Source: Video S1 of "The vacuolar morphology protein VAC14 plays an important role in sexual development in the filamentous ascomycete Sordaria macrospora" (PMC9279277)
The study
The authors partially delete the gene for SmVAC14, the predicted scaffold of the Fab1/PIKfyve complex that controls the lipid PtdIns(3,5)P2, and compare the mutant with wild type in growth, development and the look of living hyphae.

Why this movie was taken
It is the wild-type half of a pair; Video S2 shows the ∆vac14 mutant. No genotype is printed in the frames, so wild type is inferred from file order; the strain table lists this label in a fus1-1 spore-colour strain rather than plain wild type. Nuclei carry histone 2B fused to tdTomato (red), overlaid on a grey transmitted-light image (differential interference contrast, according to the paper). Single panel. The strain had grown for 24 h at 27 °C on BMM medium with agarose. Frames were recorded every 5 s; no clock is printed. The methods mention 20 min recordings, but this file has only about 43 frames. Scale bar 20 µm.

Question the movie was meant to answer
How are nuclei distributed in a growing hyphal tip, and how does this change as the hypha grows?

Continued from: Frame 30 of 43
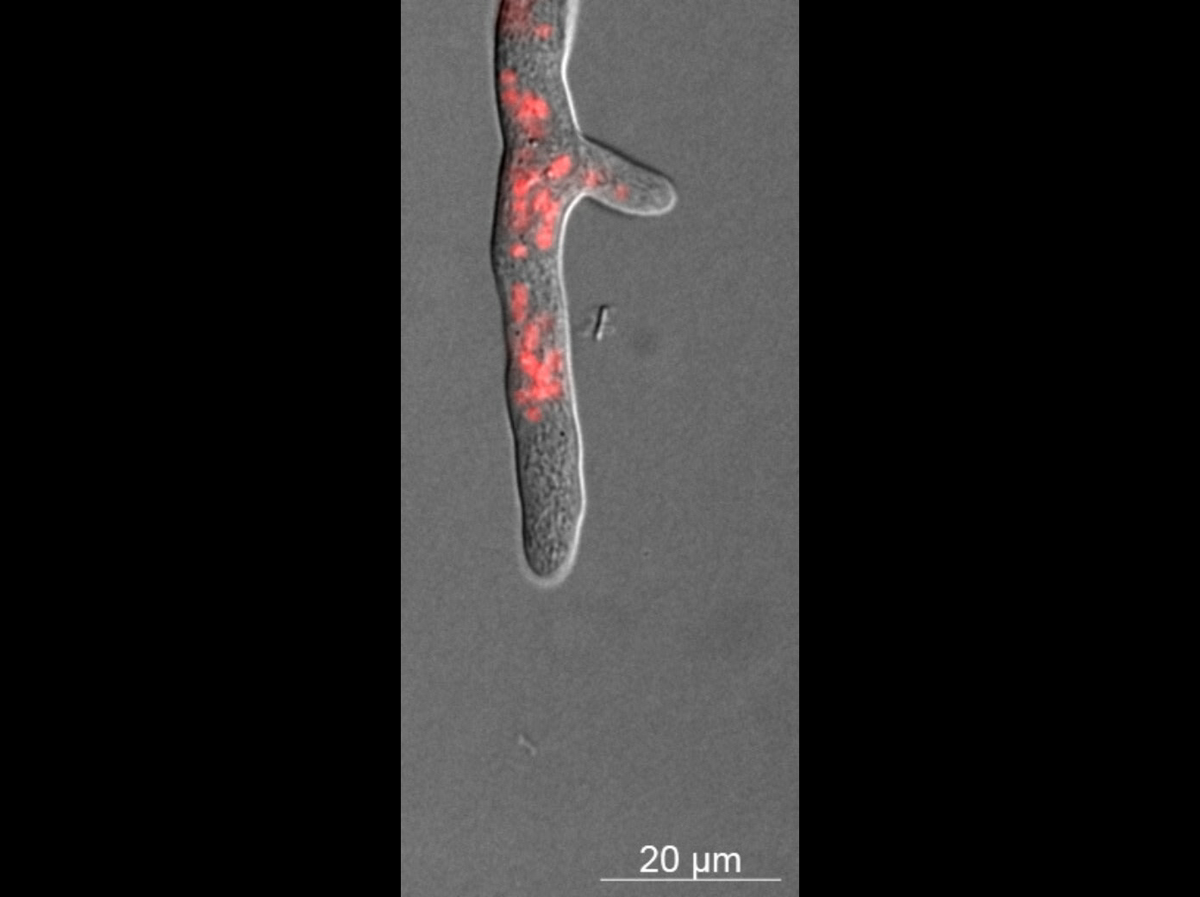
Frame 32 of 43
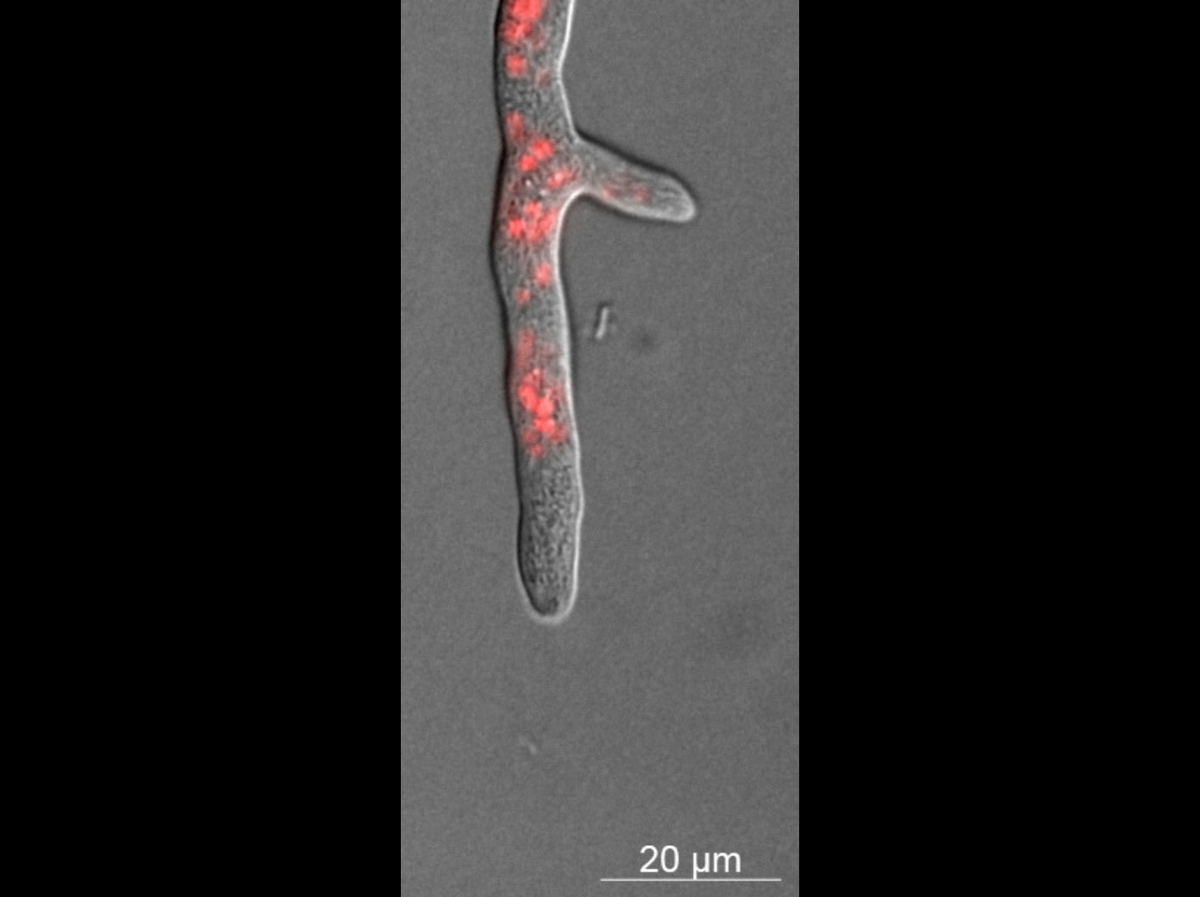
The branch has begun to carry its nuclei along at the pace of its own growth. Its tip gains about 2.5 µm in 10 s (0.25 µm/s), and the two H2B-tdTomato bodies inside advance just over 2 µm, so its nucleus-free zone stops lengthening and holds near 6 µm. It thus behaves like a smaller version of the main tip, whose nuclear front still trails by about 18 µm at roughly 0.45 µm/s. The branch nuclei look faint and drawn out, but focus also shifted.

At the junction, a third nucleus points into the branch mouth yet creeps only about 1 µm, and an incoming pair slows on reaching it. Small refractile granules there also seem to slow, which favours a local zone of weak flow where streams divide over tethering of nuclei alone. Two nuclei that have left the junction move down the main hypha at about 0.5 µm/s, so slowing is confined to the fork.

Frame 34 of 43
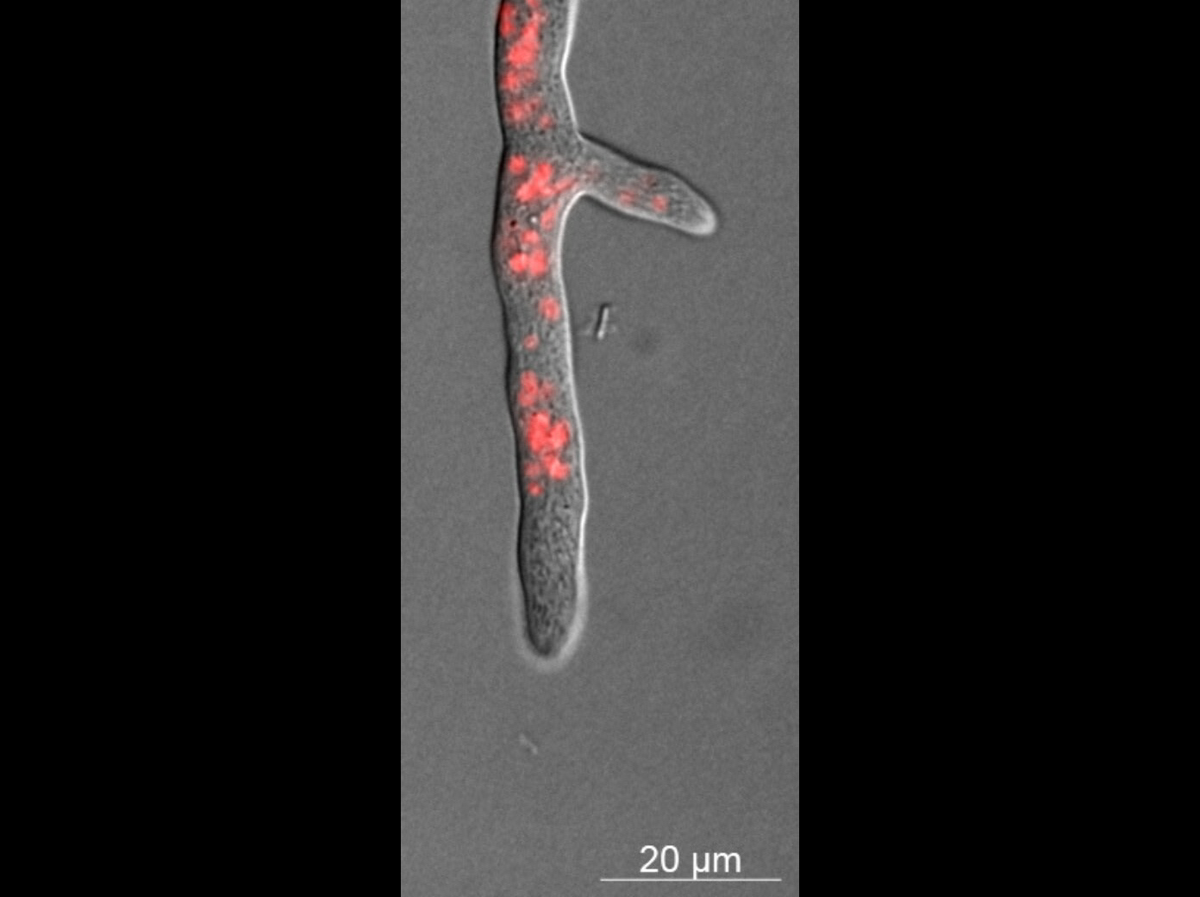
The branch is now filling with nuclei while keeping its own spacing. Its tip gains about 2.6 µm in 10 s and the two leading H2B-tdTomato bodies about 2 µm, so its nucleus-free zone stays near 6 to 6.5 µm. A third faint body beside them, along the opposite wall, and another in the neck also move outward. Both are dim and may earlier have been out of focus, so fresh entry is not certain.

At the fork, nuclei only micrometres apart behave differently. One drawn-out nucleus keeps pointing into the branch with little net advance, and another against the wall in the crotch barely moves. Neighbours in mid-channel pass at roughly 0.35 µm/s. Refractile granules now pass too, at 0.3 to 0.4 µm/s, so my slow zone should be narrowed to the branch mouth and crotch. Dividing flow would nearly stagnate at that wall, though tethering remains possible.

The main apex holds about 0.5 µm/s with its nuclear front still some 18 µm behind.

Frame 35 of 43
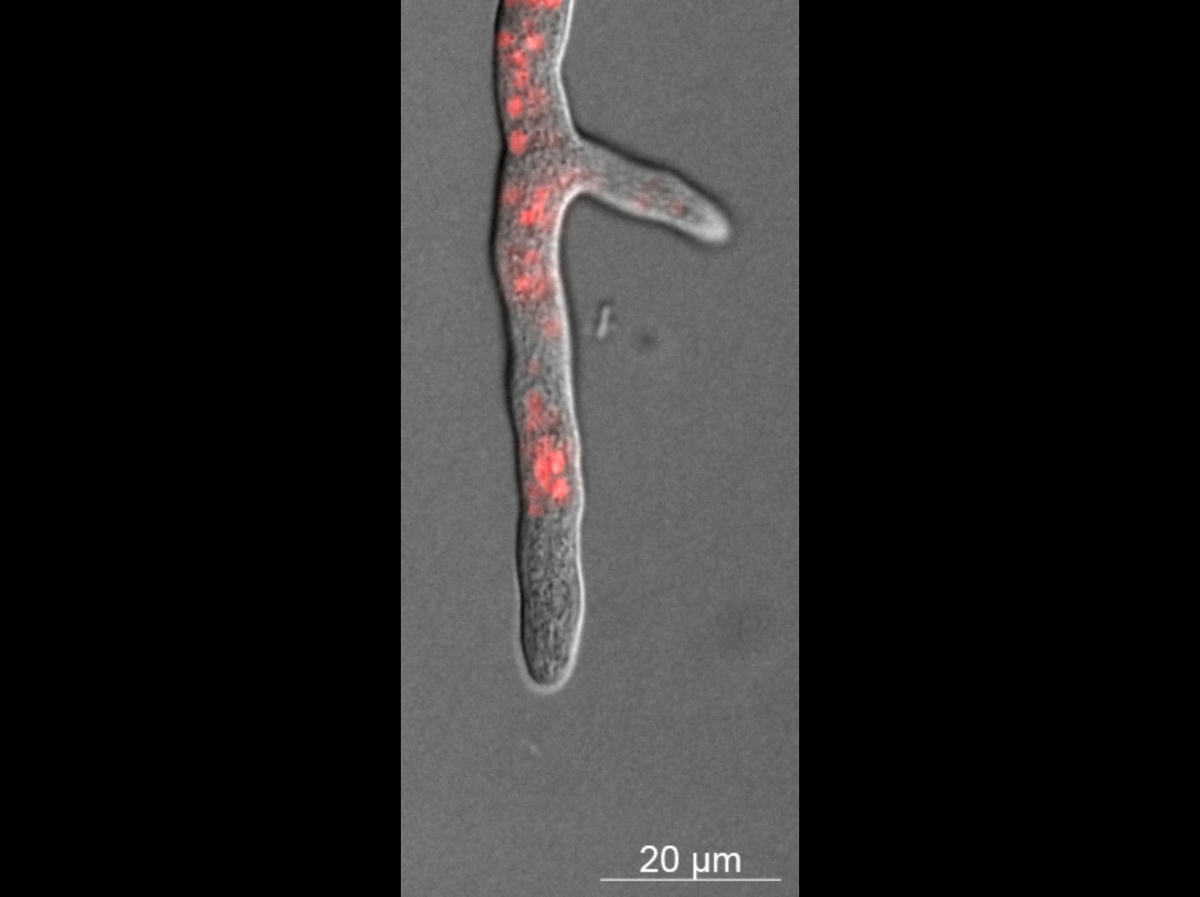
Both tips keep drawing cytoplasm through the fork, and the nuclei crowded there are passing it more freely. The large H2B-tdTomato bodies in mid-channel advance about 2.3 to 2.9 µm in these 5 s, near 0.5 µm/s, up from roughly 0.35 µm/s. That nearly matches the nuclei just below the fork (0.45 µm/s), while those upstream arrive at about 0.65 µm/s. The congestion is therefore transient, which argues against lasting tethering of these nuclei.

The drawn-out nucleus now reaches around the crotch into the branch mouth as a thin, faint streak, while neighbours continue down the main tube. Diverging flow could stretch it, as could motor pulling; a second dim nucleus may also contribute to the streak.

The two leading branch nuclei move about 2 µm and the branch tip a similar distance, so its nucleus-free zone stays near 6.5 µm. That faster pace, about 0.4 µm/s, is tentative because focus shifted. The main apex gains about 3 µm, its nuclear front 18 to 19 µm behind.

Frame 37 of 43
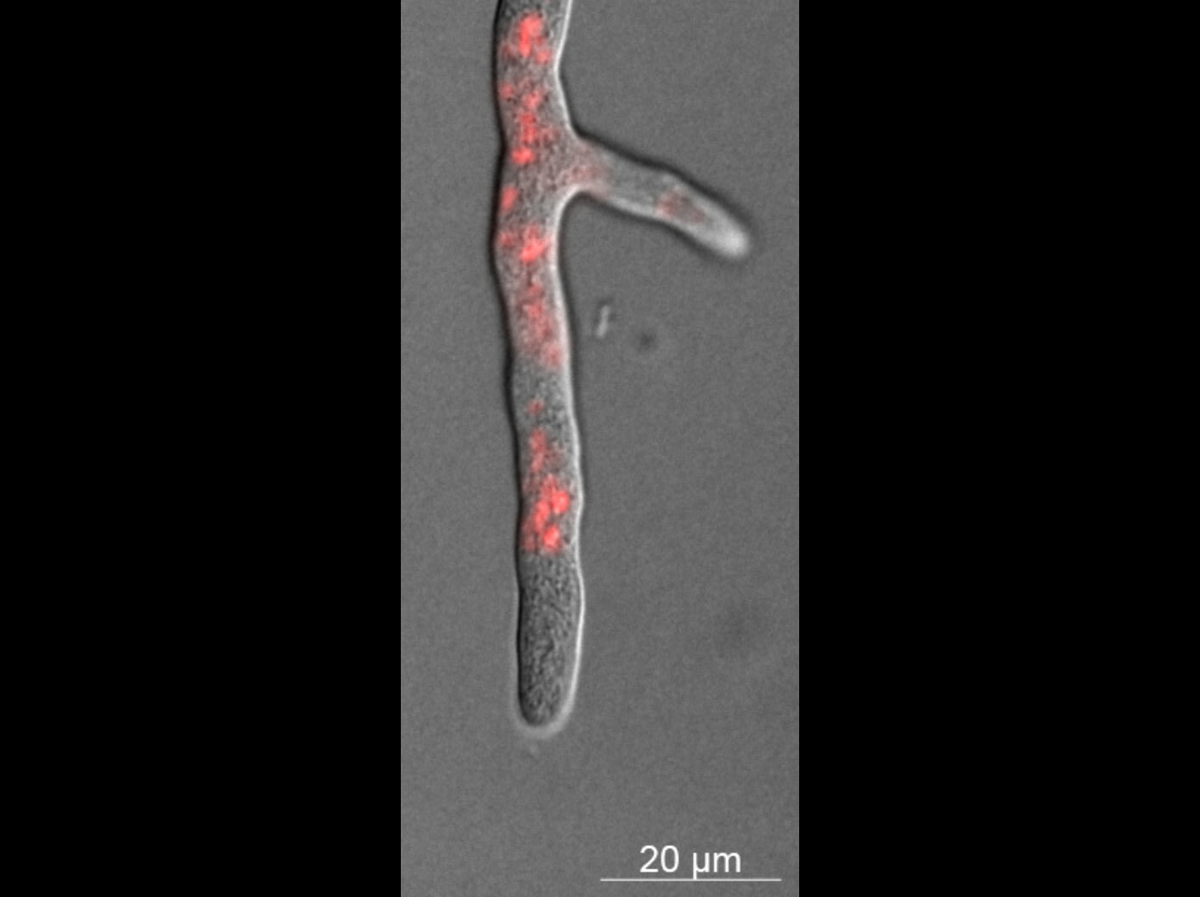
The fork is dividing the cytoplasm between two tips without a jam. An H2B-tdTomato nucleus along the wall opposite the branch passes the junction at about 0.6 µm/s, barely slower than anything upstream, while those just beyond it move at 0.4 to 0.5 µm/s. That drop fits part of the flow turning into the branch, and the free passage further weakens the case for general tethering.

At the branch mouth the streak becomes a broad, dim patch that creeps outward by only a micrometre or so; another faint nucleus from the main hypha seems to turn toward it. Probably several out-of-focus nuclei overlap there, so entry cannot be counted.

The branch tip gains about 2.5 µm in 10 s, so the 0.4 µm/s I noted tentatively did not last. Its leading nuclei, now bunched, keep pace about 6 µm behind. The main apex holds near 0.5 µm/s, but its nuclear front advances at about 0.42 µm/s, stretching the nucleus-free zone to roughly 20 µm.

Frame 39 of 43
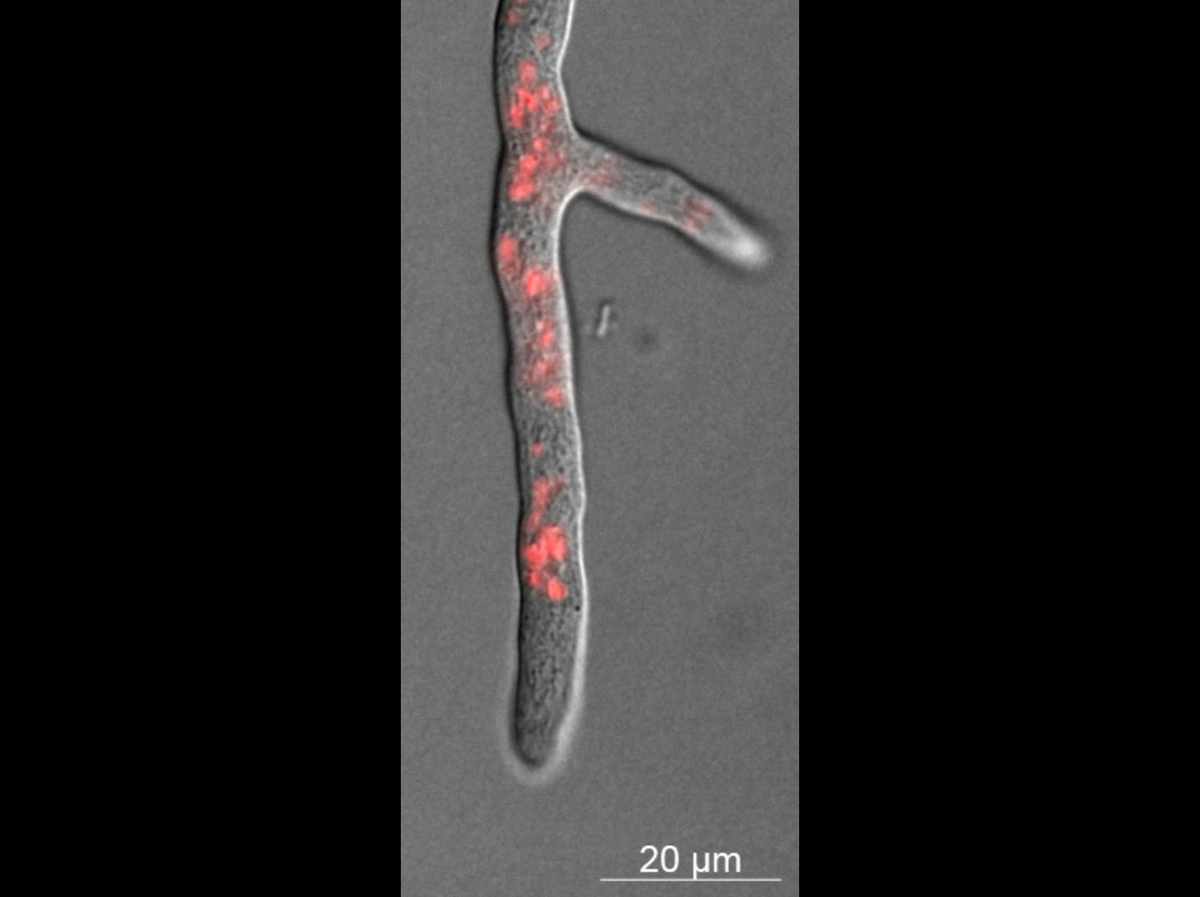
The nuclei at the front change order while the front as a whole keeps its distance from the main apex. A bright H2B-tdTomato nucleus travels at about 0.6 µm/s and passes the small nucleus that had led, which manages only about 0.4 µm/s. Apex and nuclear front each gain just over 5 µm in 10 s, so the nucleus-free zone stops stretching and holds near 19.5 µm. Neighbours only micrometres apart are thus not riding one uniform stream; motors or a faster core of the flow could explain this.

The fork slows its supply again. Some nuclei arrive at roughly 0.7 µm/s, but those beside the branch slow to 0.3 to 0.4 µm/s and bunch up, and a gap opens ahead of them.

The dim patch moves about 2 µm into the neck, so entry looks likelier. A small body runs ahead of it along the branch wall, covering nearly 4 µm in the last 5 s, about 0.7 µm/s. The branch tip gains only some 2.5 µm in 10 s, and flow should be slowest at a wall, so motor pulling becomes a stronger candidate for this nucleus. The branch's leading nuclei gain only about 1 µm, which lengthens its nucleus-free zone. Its dome is blurred while the fork is sharp, so the branch is probably leaving the focal plane and its true growth may be faster.

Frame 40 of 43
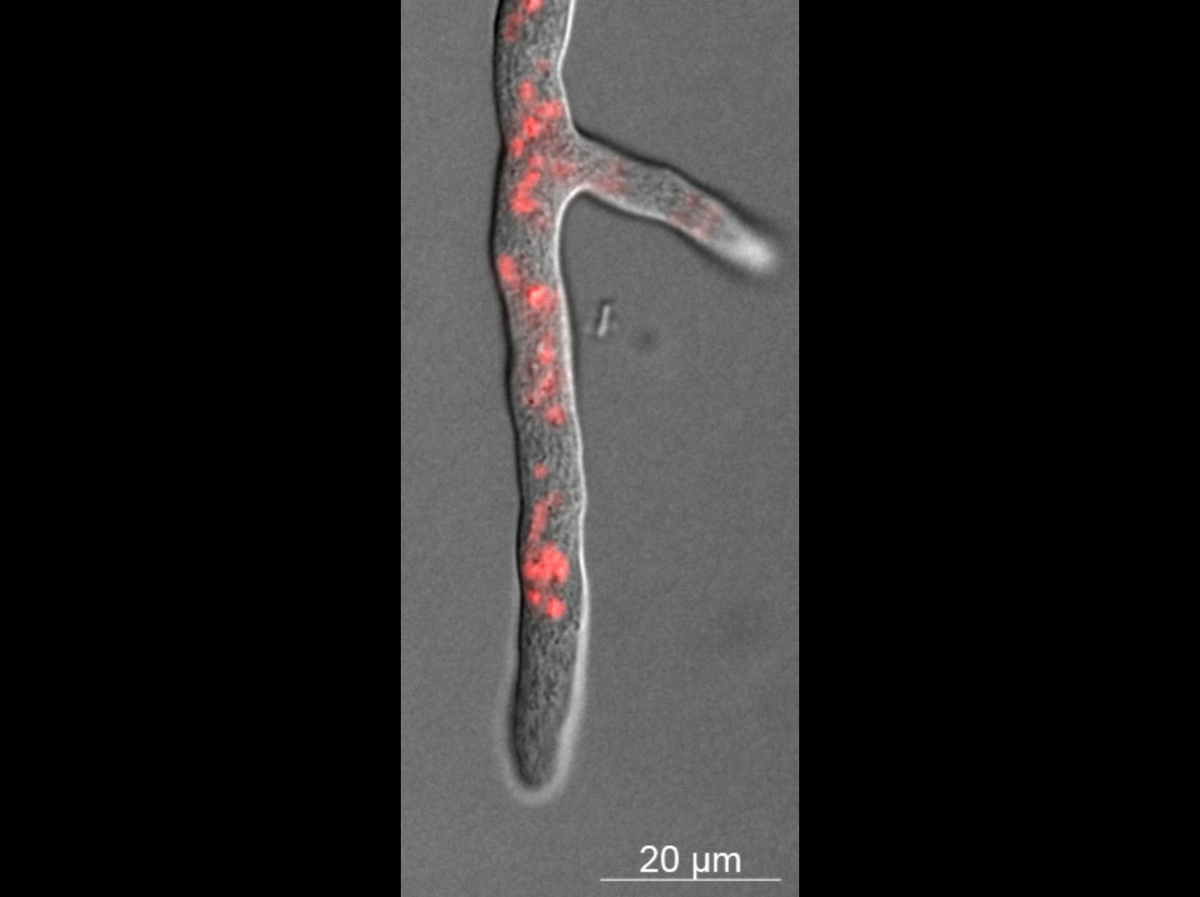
The hypha keeps its nuclear front in step with the main apex while individual nuclei shift within the group. The apex gains about 2.3 µm in 5 s and the leading H2B-tdTomato nuclei about 2 µm, so the nucleus-free zone holds at 19 to 20 µm. Just behind them, two large nuclei now overlap in a single mass; at this resolution that means crowding, not fusion.

The small nucleus behind this group covers about 2.5 µm, keeping up with it. Slight changes of pace between neighbours could come from flow differing across the tube or from intermittent motor pulling.

At the fork, nuclei leave at about 0.3 µm/s and still bunch. The dim patch moves another 1 to 1.5 µm into the branch, further supporting entry. The small body beyond it appears to have run another 3.5 µm and caught up with the leading branch group, where an extra spot now sits at the rear. That would be a second interval at about 0.7 µm/s, roughly three times the pace of the branch tip, which favours transport along microtubules over growth-driven flow alone. The branch tip and its leading nuclei advance roughly 1 µm together, so the branch keeps its own slower pace.

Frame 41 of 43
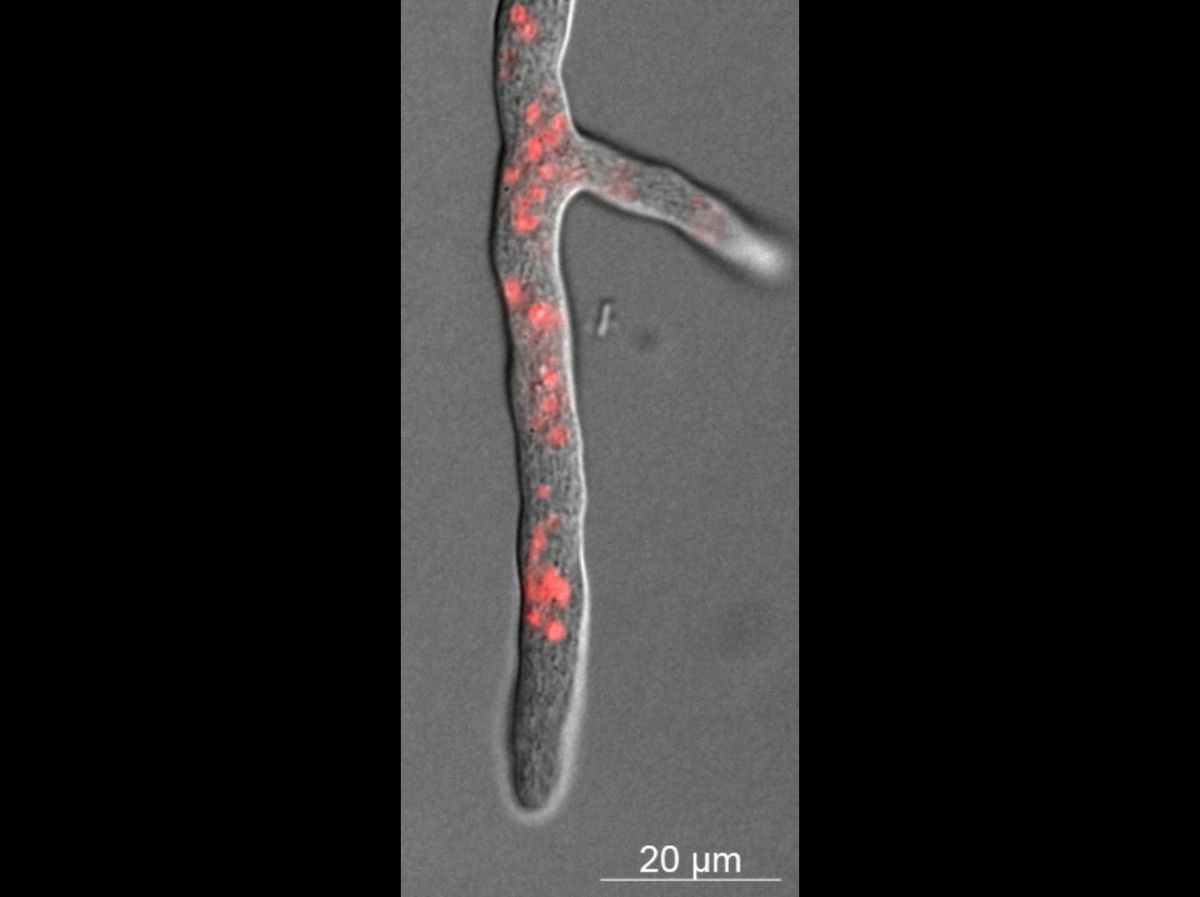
The hypha advances almost as a unit. Its main apex gains about 2.5 µm in 5 s and the leading H2B-tdTomato nuclei gain the same, so the nucleus-free zone stays near 19 µm. Behind the front, the overlapping mass, the drawn-out nucleus trailing it along the wall and the small nucleus farther back keep their order and nearly their spacing. Over this interval, shared forward flow explains most of the movement, though motors could still set where the front sits. The drawn-out nucleus keeps its stretched shape, as either shear near the wall or pulling along microtubules might produce.

At the fork, the nuclei leading the bunch leave faster, at about 0.4 µm/s rather than 0.3, while others still fill in behind. This slowdown too looks temporary. The dim patch in the branch moves outward by about 1 µm, as do the branch's leading nuclei. The branch tip seems to gain slightly more, but its blurred dome makes that difference uncertain.

